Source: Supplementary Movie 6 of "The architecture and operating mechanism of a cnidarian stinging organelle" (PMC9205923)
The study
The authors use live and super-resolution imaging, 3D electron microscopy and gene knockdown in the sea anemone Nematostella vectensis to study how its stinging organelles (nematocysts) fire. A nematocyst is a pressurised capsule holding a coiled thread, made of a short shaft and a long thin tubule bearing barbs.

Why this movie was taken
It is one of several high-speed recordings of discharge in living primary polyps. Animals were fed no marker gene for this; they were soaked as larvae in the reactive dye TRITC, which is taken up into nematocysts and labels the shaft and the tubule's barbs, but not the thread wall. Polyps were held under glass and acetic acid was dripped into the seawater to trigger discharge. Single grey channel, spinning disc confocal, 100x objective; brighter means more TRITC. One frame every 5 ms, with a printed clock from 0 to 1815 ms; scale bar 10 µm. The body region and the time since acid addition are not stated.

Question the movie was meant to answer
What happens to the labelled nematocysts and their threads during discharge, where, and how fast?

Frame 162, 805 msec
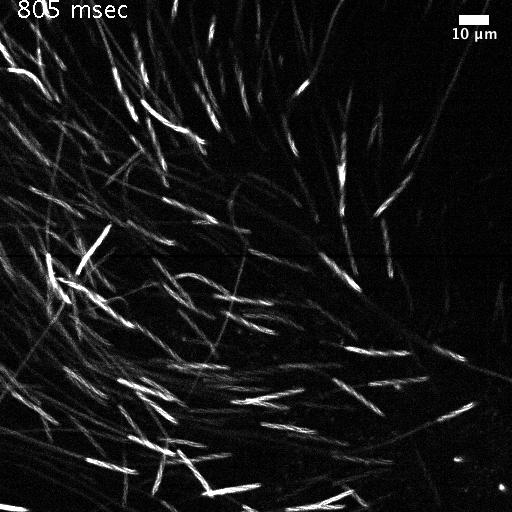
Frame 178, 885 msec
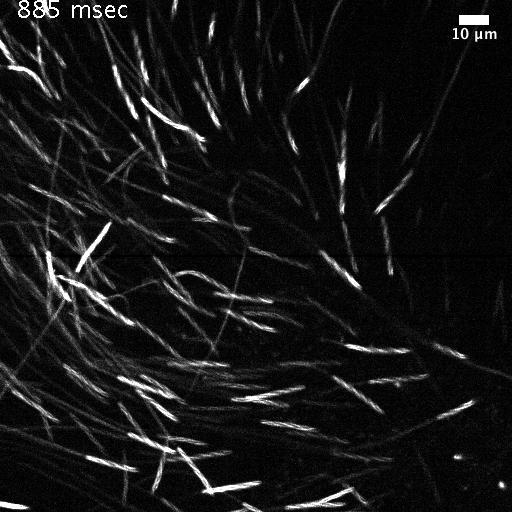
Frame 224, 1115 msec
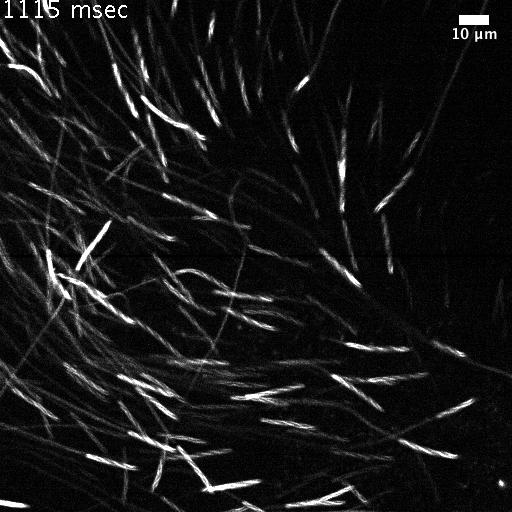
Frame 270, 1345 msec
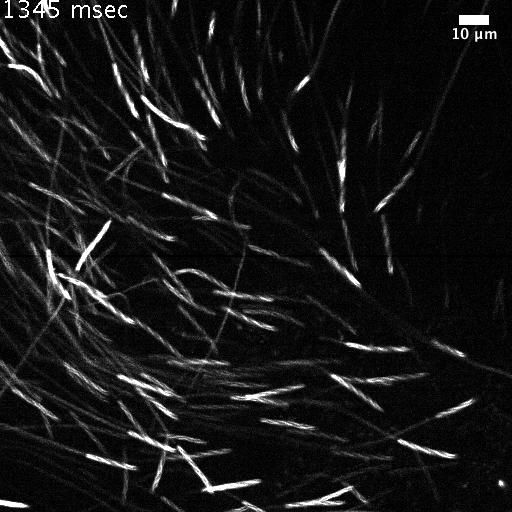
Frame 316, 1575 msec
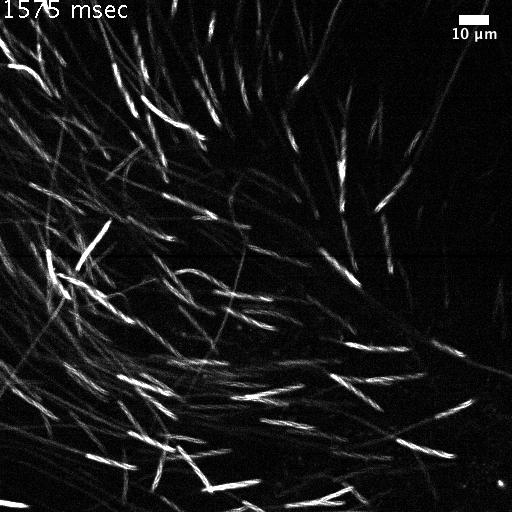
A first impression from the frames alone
A stalled tubule appears to restart after about 150 ms at nearly full speed. Seen: the tubule advances at about 1 µm per ms until 1055 ms and disappears among older shafts. A tip emerges beyond them at about 1205 ms and runs some 80 µm at about 0.8 µm per ms. Inference: if this is one thread, the driving force is kept through a stall longer than the whole shaft discharge and the first tubule run together. Eversion would then be a gated or jammable process with its energy held in reserve, rather than one continuous burst that spends itself. Thread identity across the hidden stretch is the weak point.

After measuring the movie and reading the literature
A stinging thread stalls, then restarts
In one filmed sea anemone sting, the thread almost stopped for about 145 milliseconds among older threads and then grew at least another 85 micrometres, so whatever drives it had not run out; why it stopped was not tested.

What is missing comes first: the cause of the stall was not tested, and the full pattern, a long stall and a restart in a thread shown to be the same one, rests on 1 of 5 threads traced.

A nematocyst thread turns inside out at its tip, fed by uneverted tubule sliding up its bore. Did one thread stop and restart, or were two confused?

It is very probably one thread. With the earlier scene subtracted, the path is continuous and a kymograph shows run, stall and run. The tip covers 22-72 µm in 45 ms at 1.15 µm/ms, creeps about 6 µm in some 145 ms where two old shafts meet, then emerges at 1205-1210 ms into background where nothing had been detectable. It crosses 20 µm at 0.67 µm/ms, slows again, and makes its last 45 µm at 1.05 µm/ms. This is slower than the 1.47 µm/ms just before the stall, so 'nearly full speed' is too strong.

Far behind the tip, the thread at 48-58 µm dims by a third as the tip restarts, while 500 off-thread patches changed by less than about 8%. This ties the two runs together. What the dimming means is less certain. Labelled inner tubule held still and then released would explain it, and a neighbour that never stopped dims soon after its tip passes. But other stretches of the same thread did not dim or even brightened, I chose the stretches after seeing the data, and movement or focus may contribute.

Shorter or less certain pauses occur elsewhere: 3 of 5 threads here slow or stop and resume, one runs straight through and one is ambiguous. Of four other movies, Movie 10 shows stop-and-go, two show arrest without restart within 70 ms, and one short movie shows no stop. Movie 11 shows inner tubule moving behind an arrested tip, which counts against a frozen interior as a general rule.

Some drive therefore outlasted a stall about three times the tubule run before it, in this thread. An external jam is my preferred cause (about 65%), because both slowings lie at old shafts. Old shafts are dense here, however, and the other two pauses lack a clear obstacle, so intrinsic staging remains possible (about 28%). 'Gated' and 'energy in reserve' are not shown: osmotic supply could simply continue.

The source paper says eversion continues until complete or blocked and captions Movie 10 as possibly blocked. I found no restart, stall time or tip speed in the parts read; about a sixth of the review file and the images of Figs 1 and 4 were not opened. The finding is real, small, and an extension of a known behaviour.

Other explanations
(1) Intrinsic staged eversion or internal jamming, about 28%. For: B slows near 48 µm (985-1030 ms) and E near 25-30 µm (370-405 ms) without a clear obstacle; the paper proposes repeated recharging. Against: C and the short Movie 5 run without a pause; both slowings of A lie at crossings.
(2) A different nematocyst supplies the later tip, about 2%. Against: continuity, and A's proximal change at 1210-1225 ms. Thread B is active nearby but has its own path and stops near (150,440) px by about 1165 ms.
(3) Steady advance out of focus, about 3%. Against: the tip crosses 79-99 µm progressively and in focus at 1205-1235 ms. A small hidden coil cannot be excluded.
(4) Drift, duplicated frames, bleaching or display scaling, under 1% for the tip stall. Focus or sideways movement does remain a rival for the brightness changes.

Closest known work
Nearest: PMC9205923 (source, opened in passages). Same organelle and dye; obstacles end or divert eversion; Movie 11 shows arrest with inner tubule moving. Left as new: the timing of one stall of about 145 ms and the later run of at least 85 µm, with speeds.
PMC7526891 (opened, passages): microsporidian tube has a static phase after elongation, and nuclei pause inside it. Similar theme of pausing; different organism, and tube growth does not resume in that phase.
PMC10931468 (opened by keyword): no relevant pause passage.
PMC3944512, PMC4321713 (not opened, search abstracts only): osmotic drive and elastic recoil; no stall in the abstract text shown.
Memory only, untested: older light microscopy of slow or jerky anthozoan eversion (Robson; Skaer and Picken) and a tubule-moving-front model (Park et al. 2017) that the search did not return.

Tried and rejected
Threshold arrival times gave false early arrivals over old bright shafts (104-112 µm in A; 84 µm in B) and biased the last-run speed (0.57 µm/ms); replaced by local step detection with bootstrap. C beyond about 120 µm was not used: signal there precedes the traced tip. The 38-46 µm stretch was rejected as a measure of inner content because it moves off the traced line. D was not counted as a pause. B and E pause lengths are approximate. Not done: a chance-overlap test for stalls at old shafts; a brightness test on stretches chosen in advance.

